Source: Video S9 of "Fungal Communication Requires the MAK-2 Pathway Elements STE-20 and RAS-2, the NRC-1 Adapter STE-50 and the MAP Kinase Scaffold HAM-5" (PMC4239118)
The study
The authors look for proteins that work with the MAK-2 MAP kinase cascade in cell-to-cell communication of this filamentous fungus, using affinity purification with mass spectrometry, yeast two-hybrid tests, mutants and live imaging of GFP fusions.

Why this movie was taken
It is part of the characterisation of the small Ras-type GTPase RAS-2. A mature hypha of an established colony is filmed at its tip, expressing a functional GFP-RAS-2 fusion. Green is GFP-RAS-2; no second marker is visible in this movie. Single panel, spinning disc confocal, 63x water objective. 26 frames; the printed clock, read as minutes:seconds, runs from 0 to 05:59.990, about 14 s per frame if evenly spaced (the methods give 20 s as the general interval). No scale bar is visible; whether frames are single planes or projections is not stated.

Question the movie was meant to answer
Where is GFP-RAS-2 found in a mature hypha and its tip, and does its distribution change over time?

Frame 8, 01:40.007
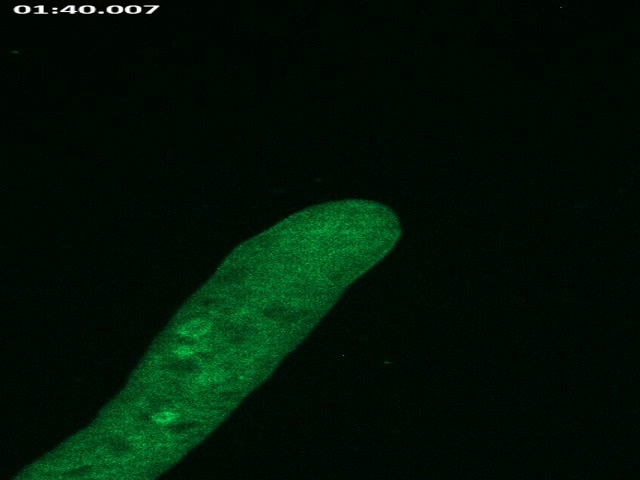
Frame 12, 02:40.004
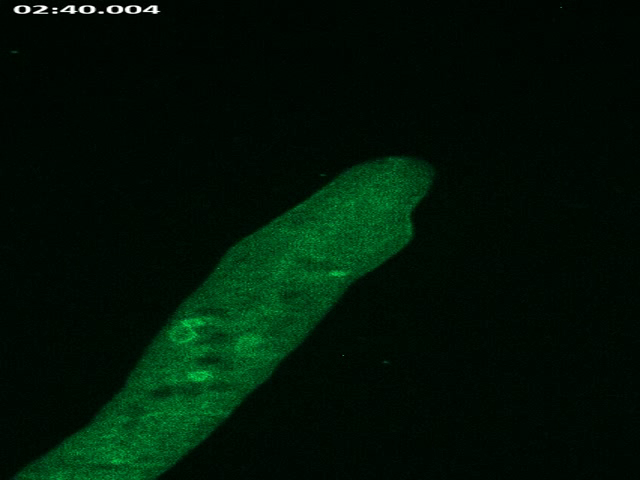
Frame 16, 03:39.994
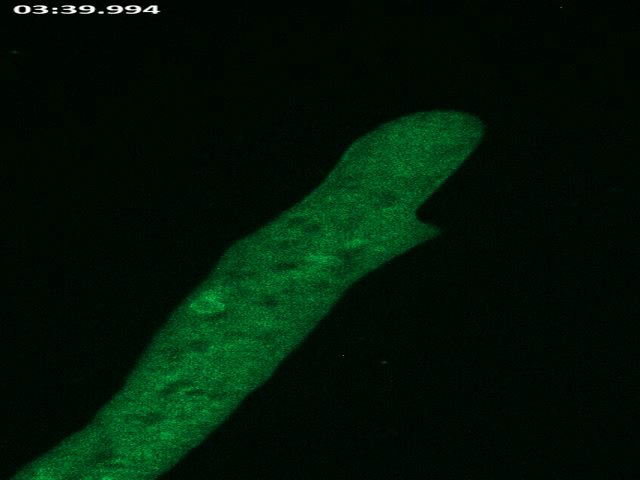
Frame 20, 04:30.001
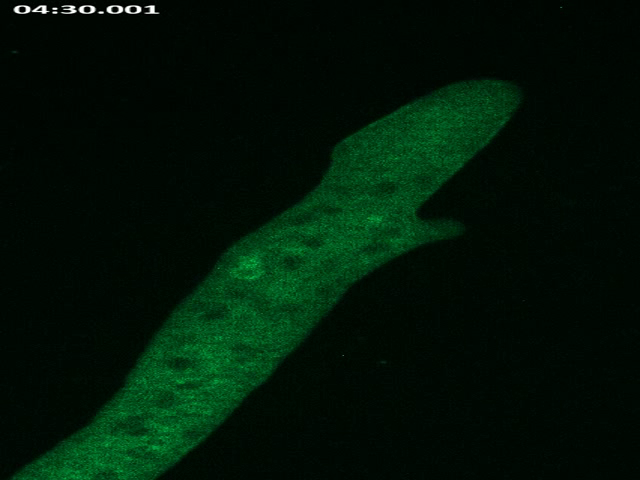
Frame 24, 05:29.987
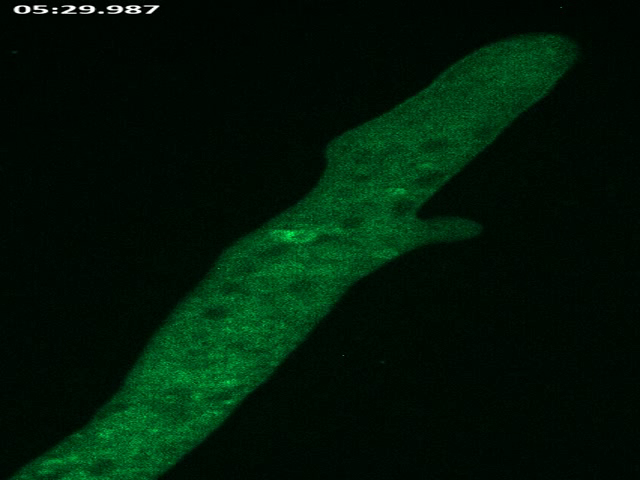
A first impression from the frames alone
A trailing RAS-2 body may dock onto a nearly stationary ring, making a joined pair that persists without fusing. Frames: a clear RAS-2 ring stays near one side wall at 1:20-1:40 while a smaller bright body closes in from behind (just behind the ring at 1:40). At 2:00 mainly the ring is clear, at 2:10 it is one compact bright patch, and from 2:30 there are two touching lobes. They remain joined to 6:00 and turn together. Knowledge: vacuolar and late endosomal compartments tether before homotypic fusion, often within seconds to minutes. Inference: the pair may be a docking event arrested before fusion; more than three minutes of persistent contact is unexpected. Budding or fission of one ring, or a single folded compartment cut by the optical section, could give the same images. The 10-20 s gaps do not prove identity.

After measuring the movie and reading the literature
Two glowing compartments meet and travel together
In one growing fungal thread, a ring-shaped compartment carrying the signalling protein RAS-2 and a smaller bright body come together near the wall, and a joined, two-part, shape-changing body is then seen for three and a half minutes; whether two bodies docked or one open pouch keeps folding cannot be decided at this time spacing.

What cannot be tested comes first: there is one event in one hypha, no tracking through the contact itself, no depth sections, no marker and no bleach test. Docking and fusion arrest are therefore untested.

The event is real. A RAS-2 ring near one side wall and a brighter compact body behind it are separate in 5 of 5 frames from 0:50 to 1:40, their gap closing from about 55 to 25 px. At 2:00 one thick-walled ring is left; from 2:30 there is a ring lobe joined to a compact lobe, clear in 10 of 16 frames to the end. The joined body travels about 160 px and reorients. Drift and repeated frames do not explain it.

Is the second lobe the trailing body? Matched-area light fits: ring plus trailer 225-348 before, 293-398 in the seven frames after, 228-310 later, against at most 205 for the ring alone, exceeded in 18 of 18 frames. At frame 22 both lobes look like loops. Against it, control scatter is 50-92, focus was not controlled, frame 9 shows a single ring, and the compact lobe emerges ahead of the ring though the trailer came from behind. I put lasting contact of two bodies at 55%, one folding pouch at 30%, overlap in depth at 8% and budding at 7%.

'Nearly stationary' holds only until 2:50; the pair then moves at 0.88 px/s with the tip at 1.09 px/s. I first thought the ring was held while its surroundings flowed past. The direct test went against this: patches along the same wall were slow too, at -3.5 to 7.8 px per 10 s. Slow cytoplasm near the wall, with noisy matches, may be enough to bring the bodies together; that is inference.

Neurospora tips contain prevacuolar compartments that look like rings but are open, fast-reshaping pouches of vesicles. These bodies resemble them, and the ring centre is as bright as cytoplasm, unlike the dark nucleus-like voids, but identity is inferred. If they are open clusters, two lobes may be an ordinary shape and no fusion need have failed.

The source paper describes GFP-RAS-2 in mature hyphae only as plasma-membrane and non-specific; Fig S5 shows no ring pair. The ccg-1 promoter leaves expression level as a possible cause of internal label. None of three other movies is a fair repeat. Left as new are the label and one example of lasting company. Fast z-stacks with RAB-7 would decide.

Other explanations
1. One folded or open pouch in changing section, trailer leaving focus (about 30%). FOR: single ring at frame 9 opening into loop plus compact part; published pouches reshape within seconds to 48 s; lobe shape keeps changing. AGAINST: the trailer's light is not lost after contact; frame 22 shows two loops.
2. Overlap of two bodies at different depths (about 8%). FOR: one view, plane or projection unknown, lobes change sides. AGAINST: together for 210 s over about 160 px. There is no usable control for chance company: the one other body that came within 43-52 px (frames 11-13) was lost from view at frame 14, so its fate is unknown; the pair's light did not rise then (398 to 372).
3. Budding or fission of the ring (about 7%). FOR: one ring at frame 9, two lobes from 11. AGAINST: frame 9 already holds more light than the ring alone (296 against at most 205).
4. Noise, drift, spliced frames: excluded.
5. Nuclear envelope rings: unlikely; presumed nuclei are dark voids without bright rims.

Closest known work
Nearest, PMC10124863 (opened in part), Bowman 2023: Neurospora tip prevacuolar compartments 1-3 um across, rings or horseshoes that are open pouches of about 250 nm vesicles or tubules, reshaping within seconds, RAB-7 and vacuolar ATPase positive, moving with bulk flow. It suggests vesicles join and leave a compartment. Left as new: RAS-2 label on such rings, and one example of two bodies meeting and staying together; the parts read do not describe that. Its supplementary movies (10 min shape changes) were not viewed and might show it.
PMC6702951 (opened at passages): NOX-1-mCherry in the same compartments, u-shaped structures; different protein.
PMC6715606 (opened at passages): Magnaporthe GFP-RAS1/2 at the plasma membrane, and in vacuoles under a farnesylation inhibitor; drug-induced.
PMC5137380 (opened at passages): Aspergillus RasA; no rings.
PMC11099166 (abstract only): HOPS in Candida hyphae; background.

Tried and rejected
The idea that the ring stalled while its surroundings flowed past, which I drew first from three patches: withdrawn, because near-wall patches were slow as well. The claim that another bright body passed by without joining: withdrawn, it is lost at frame 14. Unmatched light sums replaced by matched-area sums. Automatic lobe labels for rotation: unreliable. First static-speck positions hit noise, redone. Searches for RAS-2 on Neurospora late endosomes found nothing.

